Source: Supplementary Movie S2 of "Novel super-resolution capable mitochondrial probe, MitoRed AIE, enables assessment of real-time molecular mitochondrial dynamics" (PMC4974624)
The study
The authors test a fluorescent mitochondrial dye, MitoRed AIE, for live-cell dSTORM, a super-resolution method that builds images from the positions of single blinking dye molecules, and compare it with MitoTracker Deep Red.

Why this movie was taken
It is the long live recording with MitoRed AIE. COS-7 cells, with no damaging treatment described for this recording, were stained for 5 min and imaged under continuous excitation (561 or 568 nm, with 405 nm to reactivate dye). Each dot is a detected dye molecule. Colour gives depth, not time or brightness: the bar runs from -1.00 µm (dark purple) through red, orange and yellow to white (1.00 µm). Single panel, with the imaged volume seen obliquely inside a white wireframe box. The series covers 500 s in total; camera exposures were 5 or 10 ms. No clock or lateral scale bar is visible in the two frames seen. The first frame is denser than the last and may pool many time points; this is unsure.

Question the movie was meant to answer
What happens to the shape, position and integrity of the labelled mitochondria during prolonged continuous imaging?

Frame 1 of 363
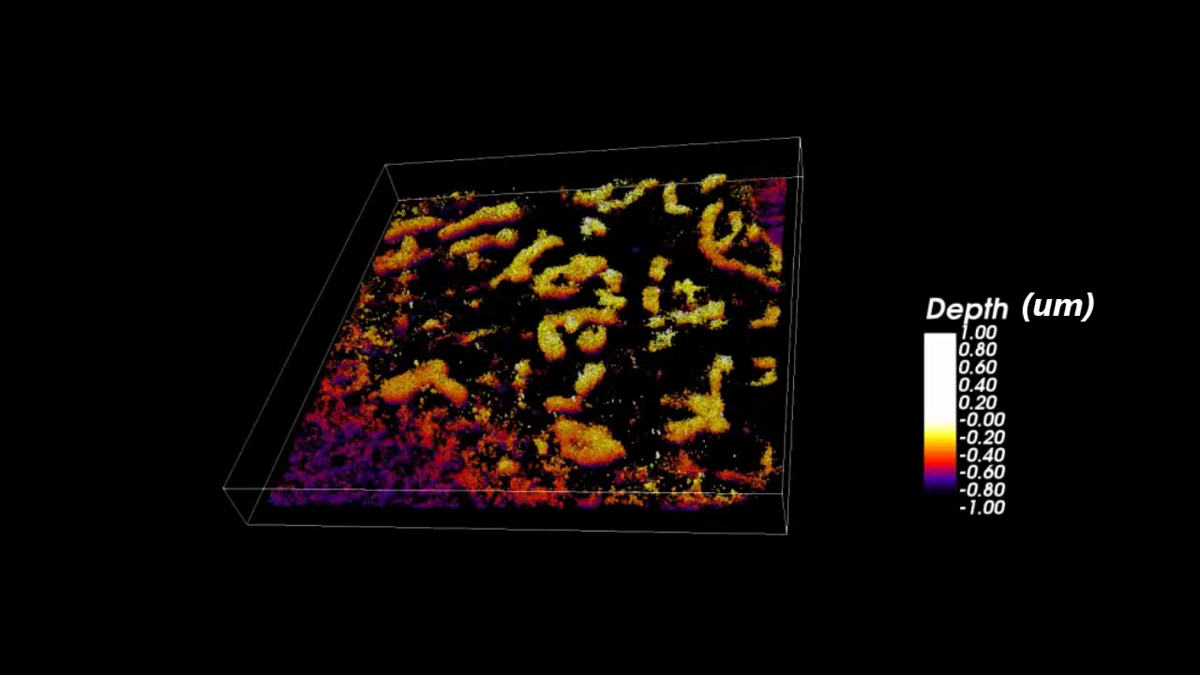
These COS-7 cells carry mitochondria, double-membraned organelles that make ATP by pumping protons across the folded inner membrane. In healthy cells they form tubules that ride on microtubules and continually fuse and divide, so their shape reflects the balance between these processes and the organelle's condition. MitoRed AIE is probably drawn in by the negative inside potential, as cationic mitochondrial dyes generally are, and each dot is one detected dye molecule rather than a readout of that potential. Prolonged excitation, with 405 nm reactivation, could generate reactive oxygen species, depolarise the organelles and drive swelling or fragmentation; the recording tests whether shape and position hold.

The mitochondria appear as separate bodies: short rods, bent tubules, a hook-like loop, a branched one and a broader plate-like one. This is very probably not a starting state but the whole recording pooled, because the companion rendering of all detections from this series has the same outlines. There, the arms of the branched body carry different acquisition times, so it may be one mitochondrion in several positions; the plate is widened by later detections along one side. Separate bodies alone do not show damage, since COS-7 mitochondria vary. The deeper molecules along one corner look diffuse here, but from above they pool into a lace of meshes resembling peripheral endoplasmic reticulum. Some dye may bind there, as mitochondrial dyes can in other work [PMC10917768], although clustered background is not excluded.

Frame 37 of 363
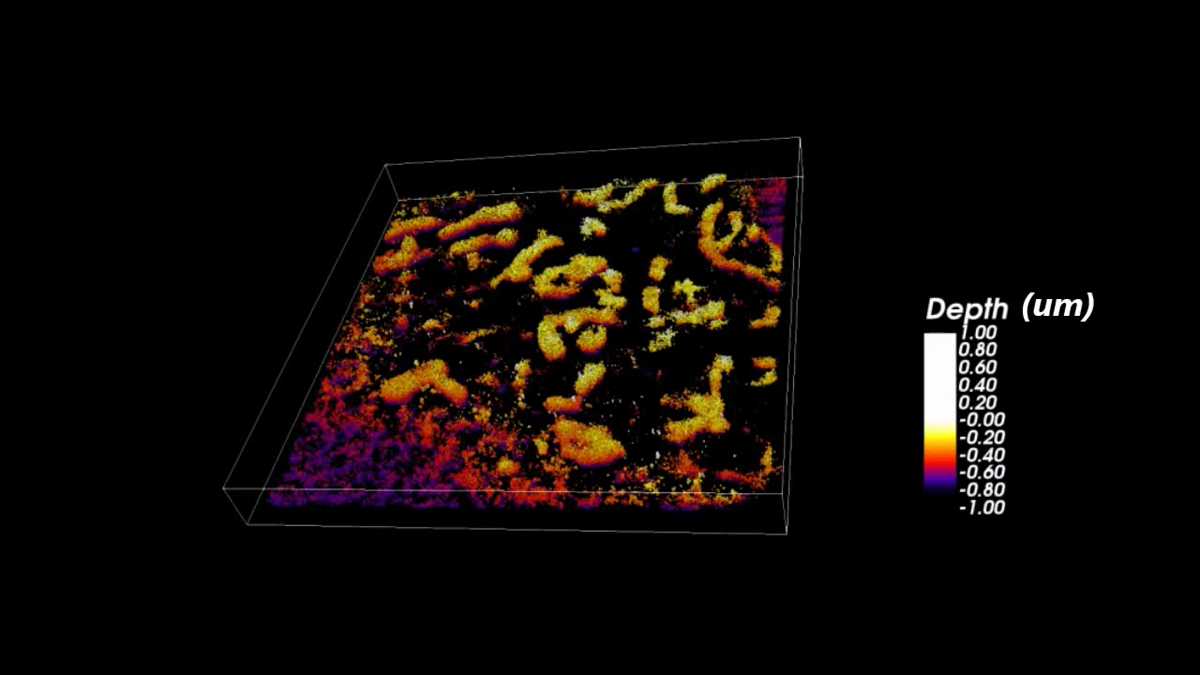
The mitochondria show no change in shape, position or depth over this interval: the bent tubule, the hook-like loop, the branched body and the broad plate all keep the same outlines. That should not yet be read as resistance to light. Even the isolated dye molecules between the organelles stay in place, whereas a dye that blinks on and off in living cells should give a new scatter of detections each time, and mitochondria usually jitter and drift within seconds. The likeliest explanation is that one reconstruction, pooled from many moments, is being held on screen, which strengthens the earlier suspicion about the first frame.

If so, organelles that appear crisp here probably stayed near one place while their molecules were collected, and the broad plate could still be a mitochondrion smeared by movement. Whether any of them swell, divide or move under continued excitation remains untested until the detections begin to change.

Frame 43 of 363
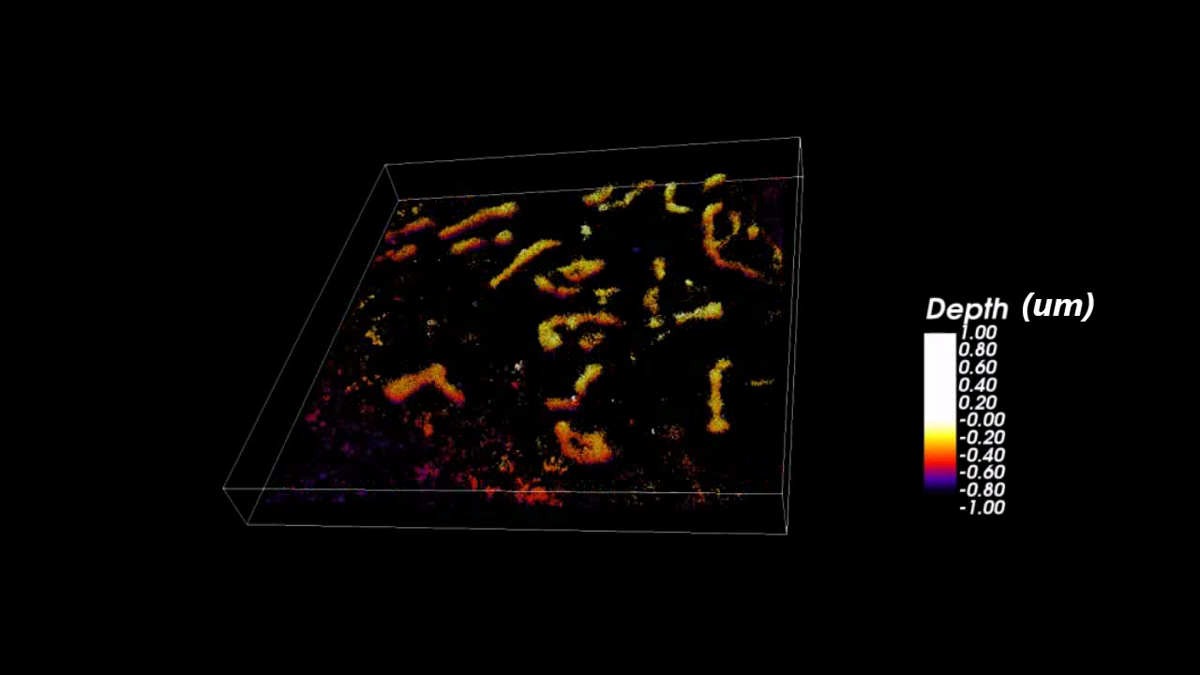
The mitochondria now appear as slimmer, sharper tubules, but they have probably not shrunk or divided. Detections thin out across the whole field in a single step, while the bent tubule, the hook-like loop and most rods keep their places and depths. That fits a switch from a pooled reconstruction to a shorter time window, as suspected. The upright rod's shaft and the lower end of the long straight rod, both prominent here, contain only early detections in the companion time-coded view, so this window comes from the beginning of the recording and is the real starting point for following single organelles.

The comparison hints at movement elsewhere in the recording. The branched body is now a single straight rod, so its side arms were probably positions that it or a neighbour occupied later. The broad plate becomes a thick, curled body around a gap, which argues against a uniformly swollen mitochondrion and favours a bent or ring-shaped one blurred by motion, although sparse sampling can also leave gaps. The deeper, lace-like molecules thin to scattered clusters rather than vanishing, so that pattern needs long pooling to show and could be sparse dye in another membrane or accumulated background.

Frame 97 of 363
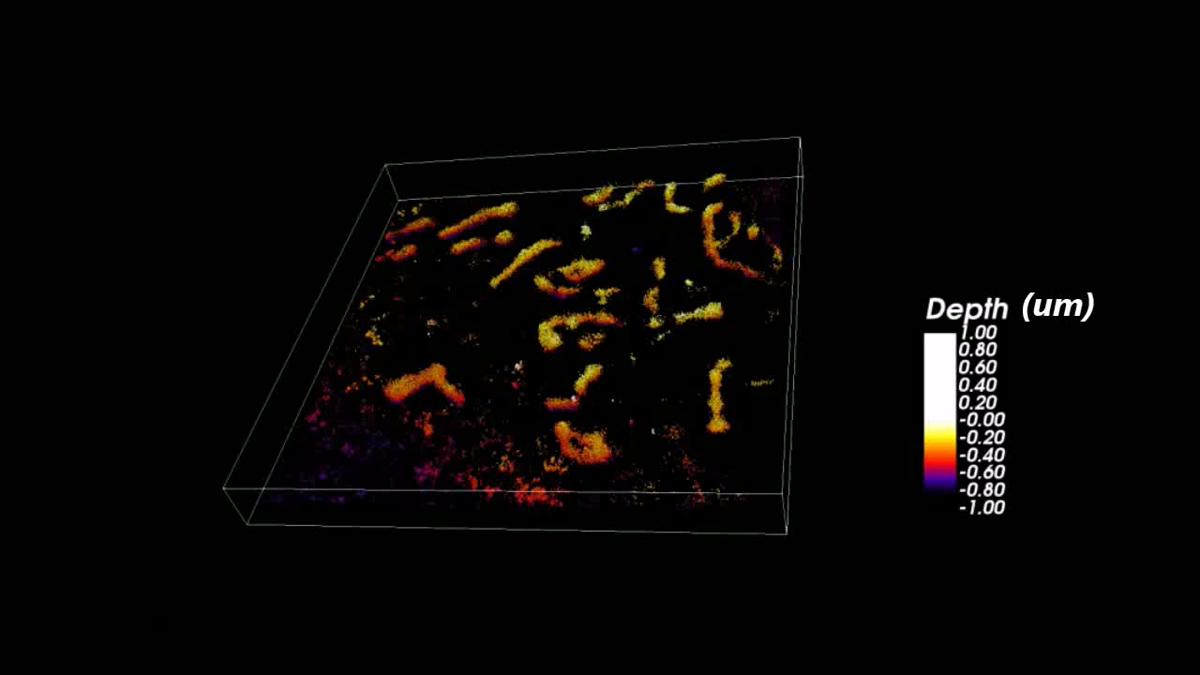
The mitochondria show no change in shape, position or depth: the bent tubule, the rods, the curled body and the hook-like loop all keep their outlines. As in the first held stretch, even isolated dye molecules between the organelles stay put, so one reconstruction is being shown again. This is not evidence that the mitochondria tolerate the light, nor does the persistent gap in the curled body confirm a ring, because no new molecules have sampled it.

Two held reconstructions mean that playback time does not track time in the cell throughout this movie. The first was the pool of the whole recording and this one is its opening time window. The sparser appearance therefore does not show dye loss, and the change from branched body to straight rod is not a remodelling event seen here. Clusters of deeper molecules still lie along the near edge of the volume, outlining no clear organelle in so short a window.

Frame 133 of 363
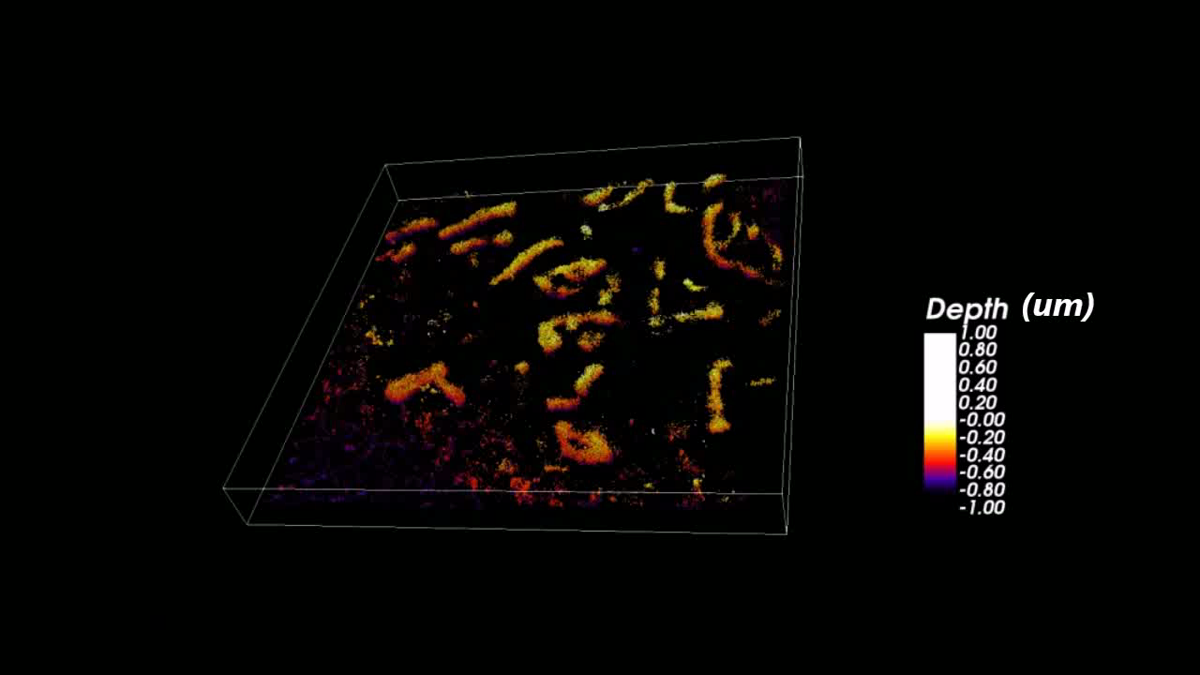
The larger mitochondria hold their form as fresh dye detections begin to arrive. Scattered molecules between the organelles now change step by step, so the display is no longer held, yet the straight rods, the bent tubules and the hook-like loop largely keep their outlines and depths, with no clear swelling or division. This is only early evidence of stability, because most of the molecules drawn here carry over from the opening window: the time windows overlap, and only a few steps have passed. The curled body keeps its central gap under partly new sampling, which slightly favours a ring or tight bend over a sampling hole.

Change is confined to small or thinly labelled bodies. A compact cluster near the centre now reads deeper, as its shallow detections disappear. A small body beside the two facing arcs extends away from them, and the arcs themselves now look more nearly joined into a ring. Short movements or bending along microtubules could explain this, but so could uneven blinking, and the overlap would smooth out any fast motion.

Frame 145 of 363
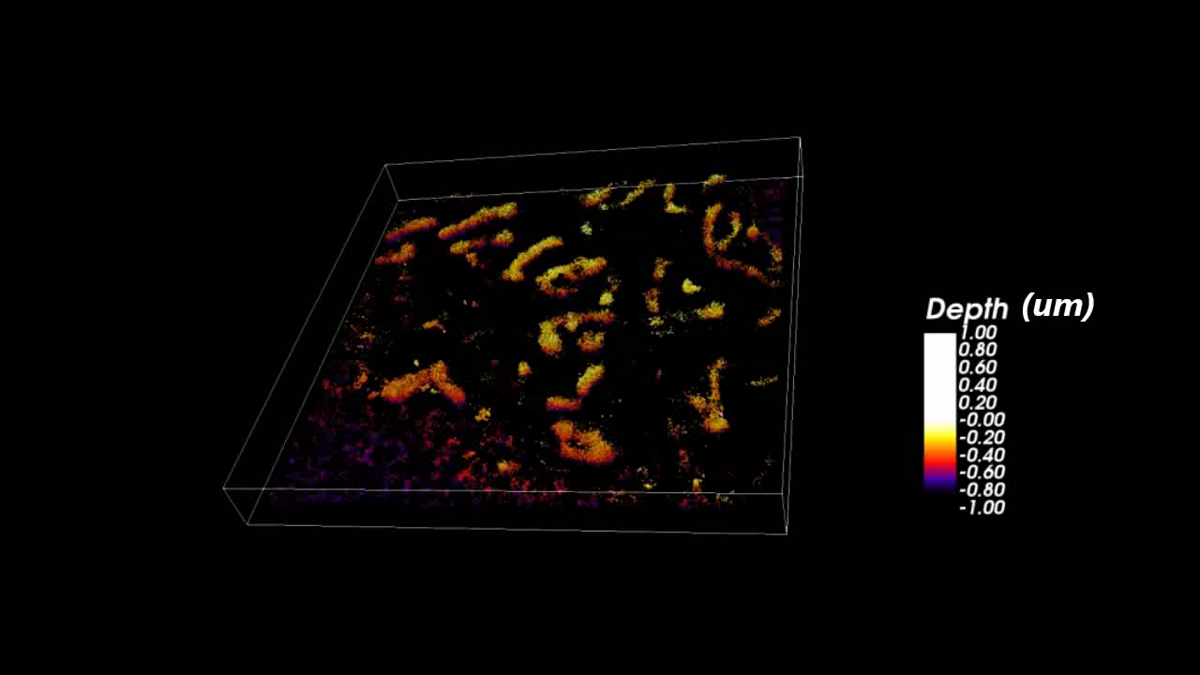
Individual mitochondria, or parts of them, now appear to move while most of their neighbours hold station, a pattern more like local transport than a cell-wide response to light. The upright rod at the right of the group gains a side body near its lower end, which strengthens over two updates as the rod's shaft thins. A mitochondrion sliding alongside, or the rod bending, could produce this; a true branch is less certain, because overlapping time windows can show old and new positions together. This supports the earlier idea that the branched outline at the start pooled several positions.

The long straight rod above the ring-like body draws in its lower end and becomes a shorter, curved tubule, probably by bending or sliding. The horizontal tubule nearby loses most detections along its middle but keeps its thicker end, so it may be withdrawing or simply less sampled; division is not established. The curled body keeps its gap, and no widespread swelling or fragmentation appears.

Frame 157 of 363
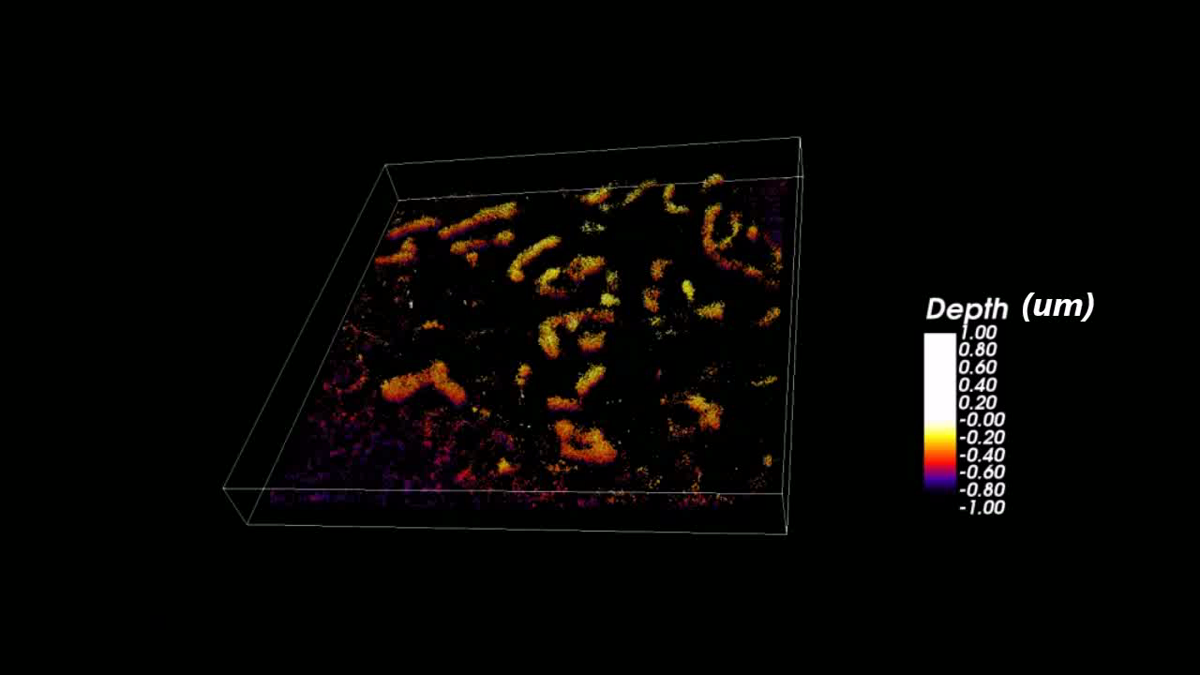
The mitochondrion at the right of the group has probably swung or bent rather than branched. Over successive updates its upright shaft fades almost completely, while the side body joins the lower end to form a short oblique rod. The earlier forked outline therefore probably combined old and new positions. Pulling along microtubules could turn one end while the other stays nearly anchored; withdrawal of one mitochondrion beside another remains possible.

The ring-like pair of arcs becomes less continuous: its upper arc now has a gap between two well-labelled pieces, and its lower arc is fainter. This could be division or separation of neighbouring mitochondria, but one late gap could also come from uneven sampling. A small, shallow body nearby lengthens and turns, consistent with local movement.

The curled body still keeps its gap, and the bent tubule and most rods hold position. Remodelling stays local, without general swelling or fragmentation under the light.

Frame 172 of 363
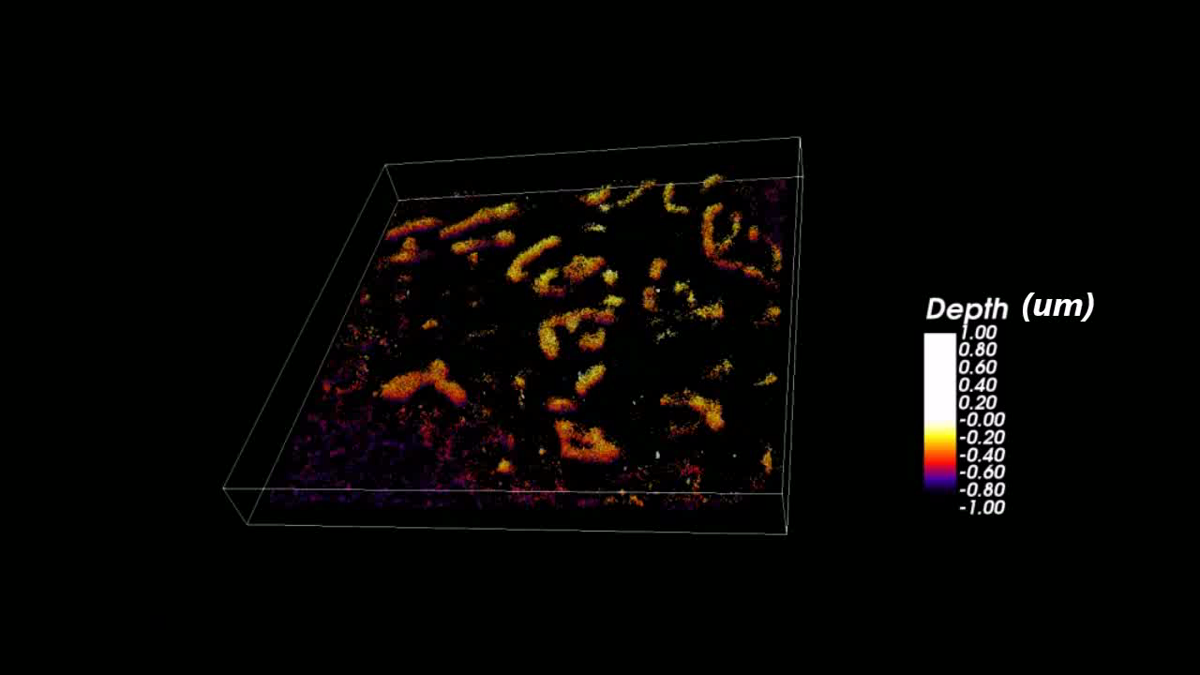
The mitochondria keep remodelling locally while most of their neighbours stay anchored. The clearest change is in the small shallow body toward the right: a compact oval bends into a hook, then spreads into a thin, broken arc. A flexible tubule tugged along microtubules or bending in place could do this, but the thin stretches hold few molecules, so the breaks do not establish division.

Nearer the front, the mitochondrion that has just swung from upright to oblique gains a better-defined thin arm from its upper end over successive updates. Kinesin can draw out such tubules in COS-7 cells [PMC7478960], although the arm was already faintly sampled and may simply be filling in. Beyond it, where the upright rod's upper end used to lie, a short streak emerges after several updates with almost no detections. It could be another mitochondrion moving in, or a piece of the old rod's tip coming back into depth or into view; its origin is not shown. The short horizontal rod above the curled body becomes more compact, consistent with one end withdrawing. At the left edge, a short rod grows a stub, making an L-shaped outline.

The curled body keeps its gap and the large bent tubule its form, so swelling or general fragmentation is still not evident.

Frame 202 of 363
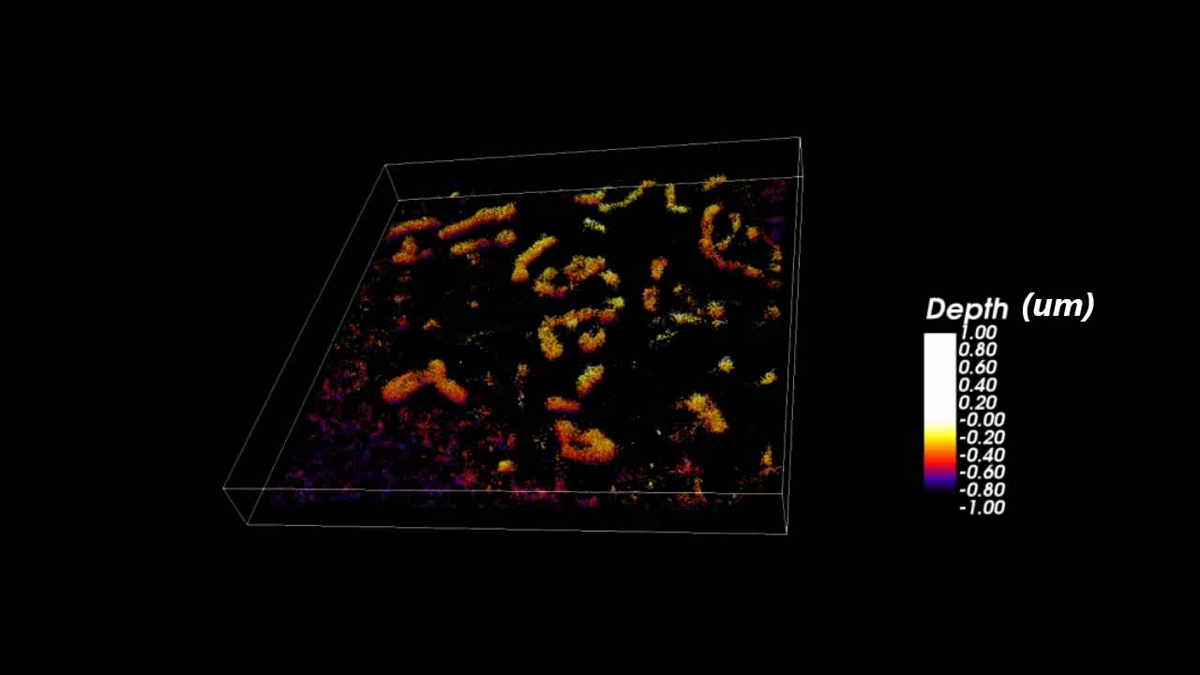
The mitochondria continue reshaping at their ends and thin parts while their thicker bodies stay anchored. The front-right mitochondrion, now oblique, keeps its thick segment but progressively loses the thin arm at its upper end, mostly late in the interval, which fits retraction after a brief extension. Loss of dye sampling along the arm is also possible, and no detached piece marks a division. The streak beyond it gathers into a small, shallower body, so that mitochondrion has probably contracted or tilted end-on; this one rounding body is weak evidence of light damage.

The two arcs of the ring-like body become more continuous along their lower side. This weakens the earlier suggestion of division, though refusion of separate pieces cannot be excluded. Under the arched tubule, the compact body gains a notch and becomes a small hook, probably by bending. The curled body's gap narrows gradually as its free side thickens, consistent with the bend tightening rather than the whole organelle swelling, since the area it covers hardly changes. The large bent tubule and straight rods hold shape and depth, so general fragmentation remains unsupported.

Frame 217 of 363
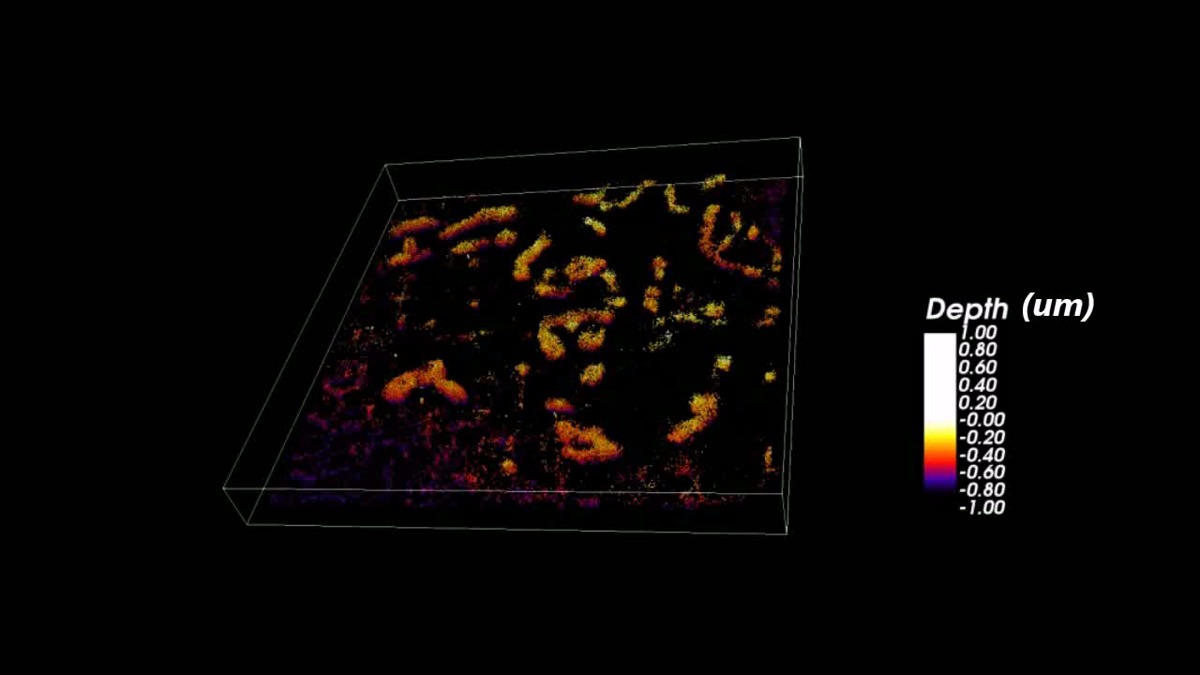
The mitochondrion near the front right swings or bends its lower end to the opposite side while its upper end stays nearly anchored. A sparse arm first fills in beside the old segment, giving a fork; the old end then fades, leaving one oblique rod of similar thickness. Overlapping time windows explain the fork better than branching or division, and motor pulling along microtubules could drive the swing. This reverses the earlier swing of the same mitochondrion, in which the lower end stayed and the upper end moved, so neither end is a fixed pivot and the organelle shifts sideways by moving its ends in turn. The new arm lies on the other side of the rod from the thin one that retracted, so it is not that arm returning.

The oblique rod above the curled body loses its lower tail and becomes compact, consistent with shortening or tilting. In the hook-like loop the thin inner strand is beaded but still continuous.

The curled body keeps its gap, so the tightening noted before has not closed it. The large bent tubule and most rods hold shape and depth: the reshaping remains local, without general swelling or fragmentation under the light.

